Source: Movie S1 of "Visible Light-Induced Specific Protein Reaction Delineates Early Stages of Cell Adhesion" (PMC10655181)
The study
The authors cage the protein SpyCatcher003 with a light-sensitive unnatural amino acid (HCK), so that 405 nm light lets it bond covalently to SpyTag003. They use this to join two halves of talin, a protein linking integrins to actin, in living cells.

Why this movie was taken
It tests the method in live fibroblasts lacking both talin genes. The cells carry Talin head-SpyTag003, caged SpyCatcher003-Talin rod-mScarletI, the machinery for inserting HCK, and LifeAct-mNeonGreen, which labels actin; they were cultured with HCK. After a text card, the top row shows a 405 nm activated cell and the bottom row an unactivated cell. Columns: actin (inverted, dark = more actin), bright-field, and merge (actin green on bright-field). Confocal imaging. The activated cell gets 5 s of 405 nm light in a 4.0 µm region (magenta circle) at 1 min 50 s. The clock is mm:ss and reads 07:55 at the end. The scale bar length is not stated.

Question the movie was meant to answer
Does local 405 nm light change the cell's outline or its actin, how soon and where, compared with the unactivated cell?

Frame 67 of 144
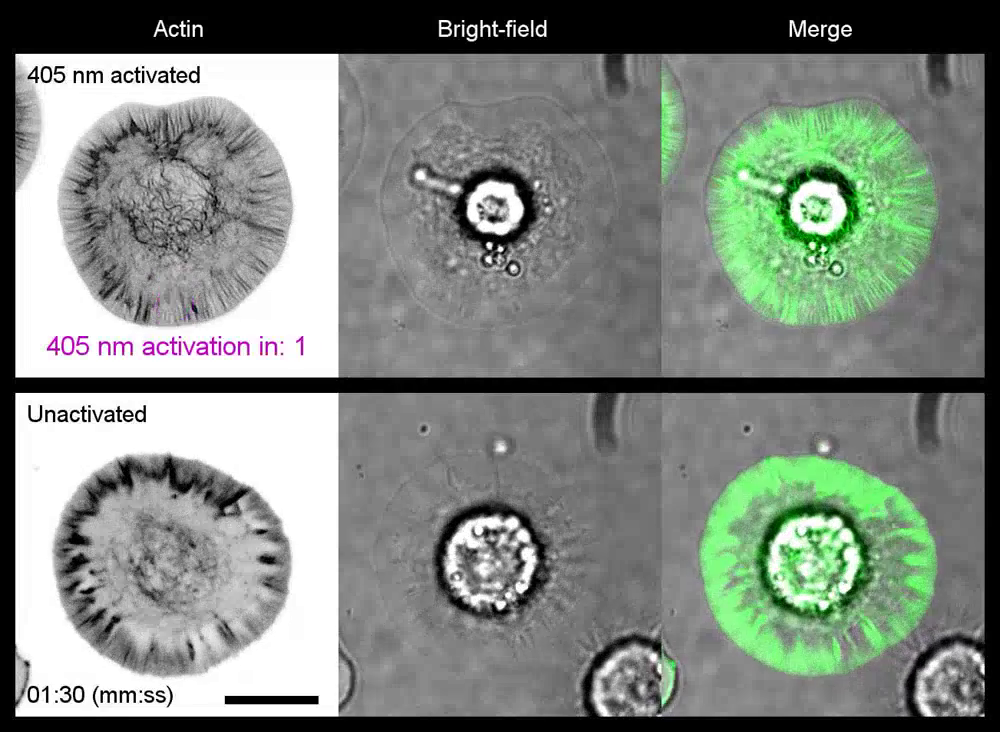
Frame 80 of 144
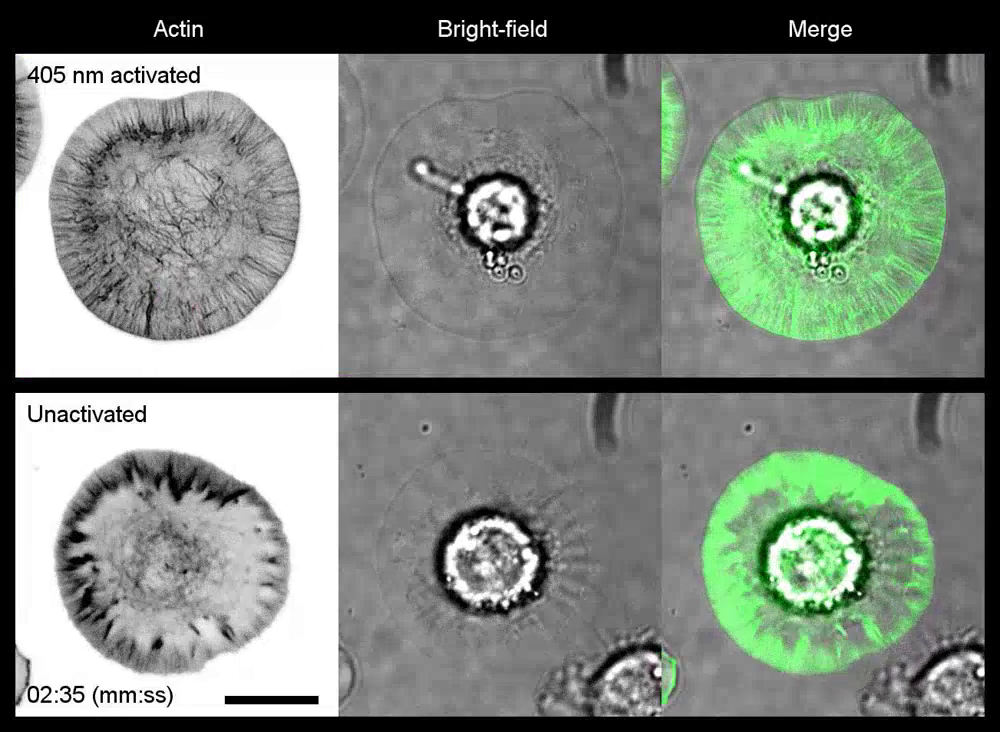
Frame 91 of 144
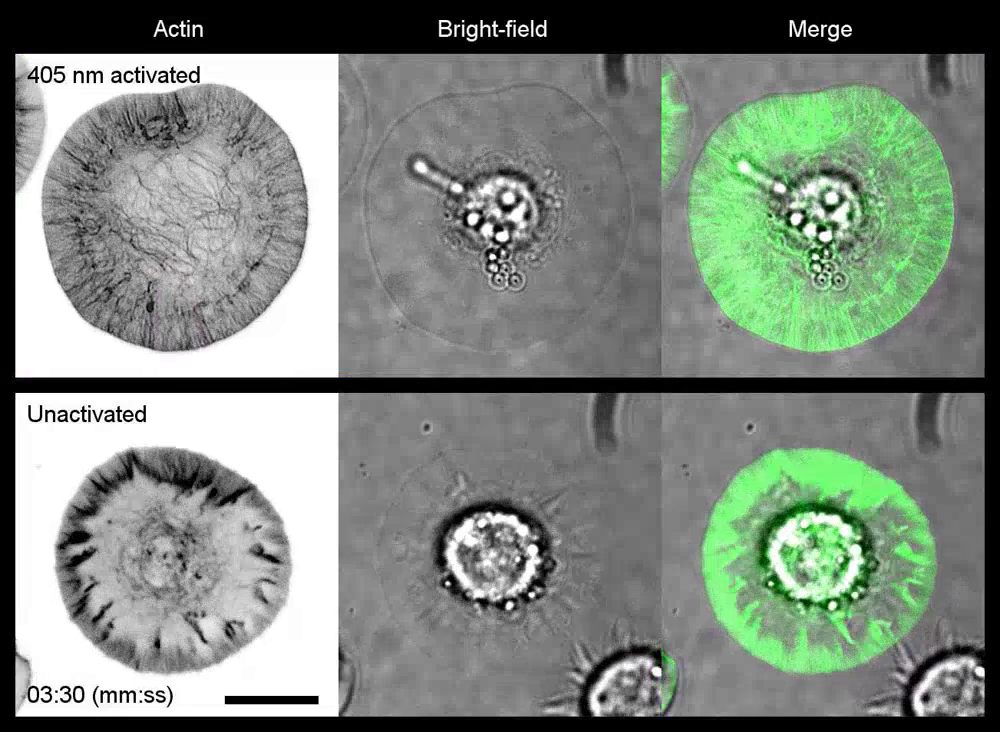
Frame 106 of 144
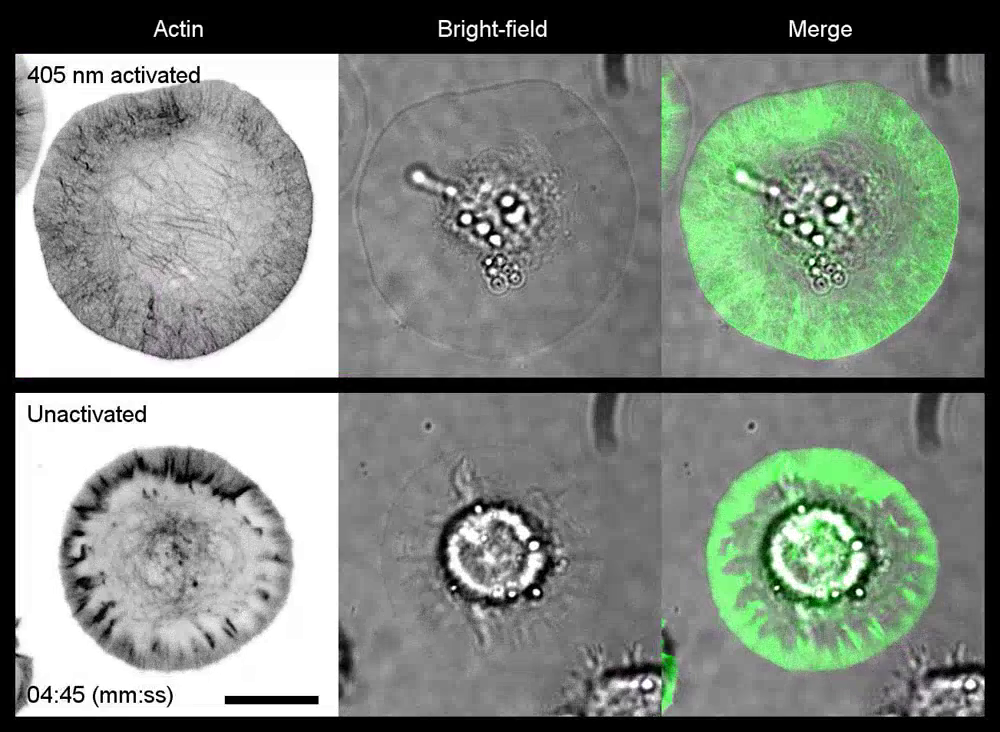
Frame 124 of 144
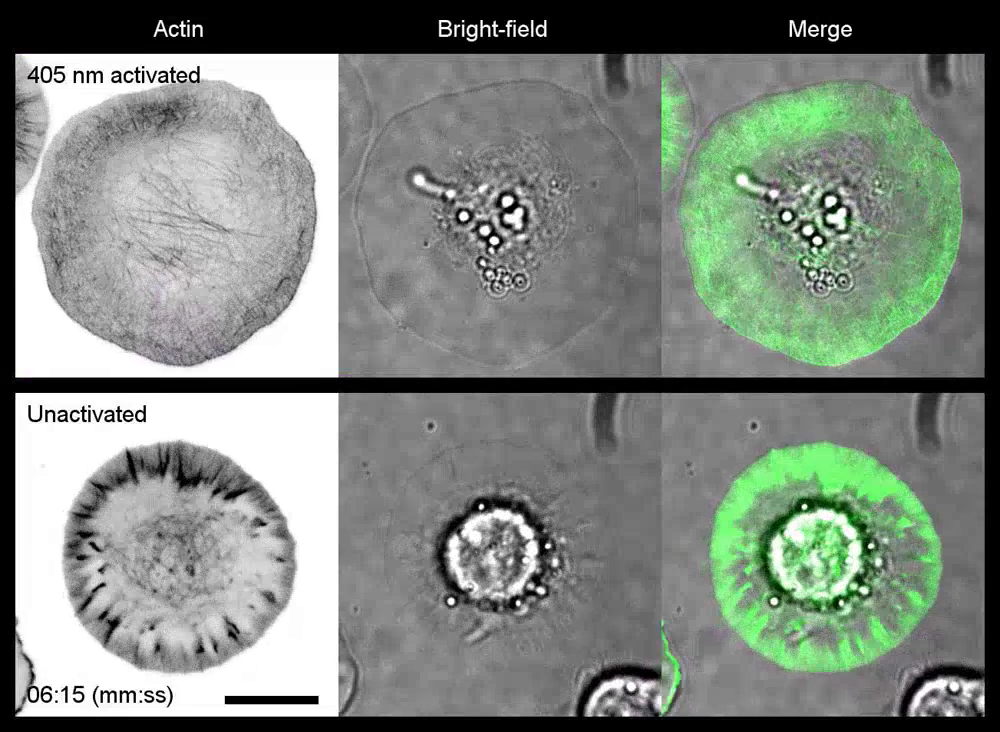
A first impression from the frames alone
A spot covering a few percent of the footprint converts the whole cell to a spread state. Seen: the 4 µm spot occupies roughly 3% of the projected area (from the notes' estimate of a cell about 24 µm across), yet the footprint grows about 50% and then plateaus. Inference: either many caged molecules diffuse through the beam during the 5 s, or only a small joined fraction is needed and the response is threshold-like, with talin clutch engagement reinforcing itself through integrin activation and traction. A threshold would be a new quantitative feature of talin-dependent spreading.

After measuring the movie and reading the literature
Light on one spot spreads the whole cell
In the one lit cell of this movie, light on a spot covering 2.5% of the footprint made the cell spread by about half, first near the spot and about 12 seconds later on the far side, as the authors' own legend says; nothing here shows an all-or-none switch.

What cannot be settled comes first. A threshold needs a dose series, and talin diffusion needs talin imaged over time. The movie has neither: it shows actin in 1 activated and 1 unactivated cell.

What is seen is clear. The activated cell covered 497 µm² before the pulse, and the 4 µm spot is 2.5% of that. Its footprint rose to 1.18 times the start by 155 s, 1.30 by 200 s and about 1.5 by 375-475 s, while growth slowed from 2.5 to 0.07 µm²/s. All 60 usable edge rays advanced. The unactivated cell's area changed by about 2%. Drift is excluded. The plateau is softer, since the lower edge leaves the panel and retracts.

The response starts at the spot. The far edge, over 20 µm away, starts about 12 s later. Distance explains onset better than a constant or two-level step, and pre-pulse edge movement shows no such pattern.

Two measurements limit the reading. The unactivated cell becomes lopsided by the same amount over the movie (0.81 against 0.79 µm), so the larger final extension near the spot is weak evidence of a graded response. And a diffusion model evens out within about 20-45 s at 5-10 µm²/s, so diffusion alone would not keep the far side slower for minutes; retention or ordinary asymmetry is needed. Diffusion to a threshold would also delay the far side, so a threshold is not excluded.

The premise that a 2.5% spot means a 2.5% dose is unsafe. By the Methods, the spot received about 400 J/cm², about 150 times the wide-field dose that triggers spreading. About 30 ms in the beam equals that dose, and in a flat-cell simulation 14-25% of molecules get it. This is inference; thickness and binding are ignored.

The source already reports this. The legend for this movie says light triggers 'initial local extension of the lamellipodium, followed by global cell spreading as reconstituted talin diffuses throughout the cell'. Fig. 2 plots only the lit site, and Fig. 3 gives area after wide-field light. Elsewhere, talin slows actin flow in a manner graded with expression, and a minority of talin carries force, so a modest joined fraction sufficing would be unsurprising.

Verdict: real in this one cell, reported and explained by the authors. Diffusion from the spot is the likelier cause (about 70%); a threshold (about 10%) is untested.

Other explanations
1. All-or-none threshold with self-reinforcement: about 10%. FOR: abrupt onset, 60 of 60 rays respond, and diffusion to a threshold would also give a delayed far side, so the onset order does not exclude it. AGAINST: rate and extension differ with distance, though this is weakened by the unactivated cell's asymmetry; talin slows retrograde flow in a manner graded with expression in talin-knockdown cells. Area ratio about 1.5 against about 1.65 and 1.95 at 3 and 10 min after wide-field light (read by eye, Fig. 3B) is from different cells and is weak.
2. A small joined fraction suffices, saturating but not switch-like: about 50% likely to contribute (overlaps the best explanation). FOR: 4.1% of talin speckles are in the clutch state; <15% of fly muscle talin bears detectable force; Fig. 1E shows much unjoined protein after 3 min of light, by eye, with swapped constructs. AGAINST: joined fraction in this cell is unknown.
3. Pre-formed non-covalent complexes before light lower the requirement: possible contributor. The authors suggest this because unactivated SpyTag003 cells are larger than mutant-tag cells.
4. Scattered 405 nm light uncaging across the cell: 5-8%. 1/150 of the spot fluence would suffice, but alone it gives no distance-ordered delay.
5. Mechanical or signalling wave from the spot: about 10%. The delay fits also a constant speed of about 1.5 µm/s; AIC prefers squared distance by only 4.4, on correlated rays.
6. Phototoxicity or heating: <2%; no-HCK cells did not extend (Fig. 2C).
7. Drift or display artefact: <2%.

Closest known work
Nearest: PMC10655181 (opened, the source). Same cell, same local-then-global spreading, same diffusion explanation. Left as new: only numbers the paper does not plot (2.5% spot ratio, 12 s far-side delay, dose comparison) from 1 cell.
PMC10733299 (opened, matching passages): talin in talin-knockdown Xenopus cells slows retrograde flow according to expression level; 4.1% of speckles in the clutch state. Same clutch; no light trigger or whole-cell area.
PMC6453563 (opened, matching passages): <15% of talin bears detectable force in fly muscle. Different system.
PMC6310885 (opened, matching passages): ordinary fibroblast spreading is fast then slow, so deceleration is no threshold signature.
PMC11869211 (opened, matching passages): review summarising the source; no threshold seen in those passages.
PMC8131925 (opened, search words gave no match; abstract only): light recruits talin to the membrane and activates β3 integrin.
PMC4040925 (opened, matching passages): no talin diffusion value found there.
PMC10370186 (source preprint): not available.

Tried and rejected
First segmentation merged the neighbour and label late (false jump at 340 s); replaced by ray-casting with those sectors removed. Edge threshold 10-30 stable; 45 fails for late area. Drift rejected.
My first report used the final-extension gradient as evidence against a switch. The unactivated cell makes an equal late asymmetry (0.81 against 0.79 µm), so that argument is narrowed. Free diffusion as the sole cause of a gradient lasting minutes is rejected by the forward model at D = 5-10. A two-level onset step fits worse than distance. The apparent D is not treated as a measurement.
Searches for talin thresholds, dose dependence and diffusion returned no talin threshold for spreading.

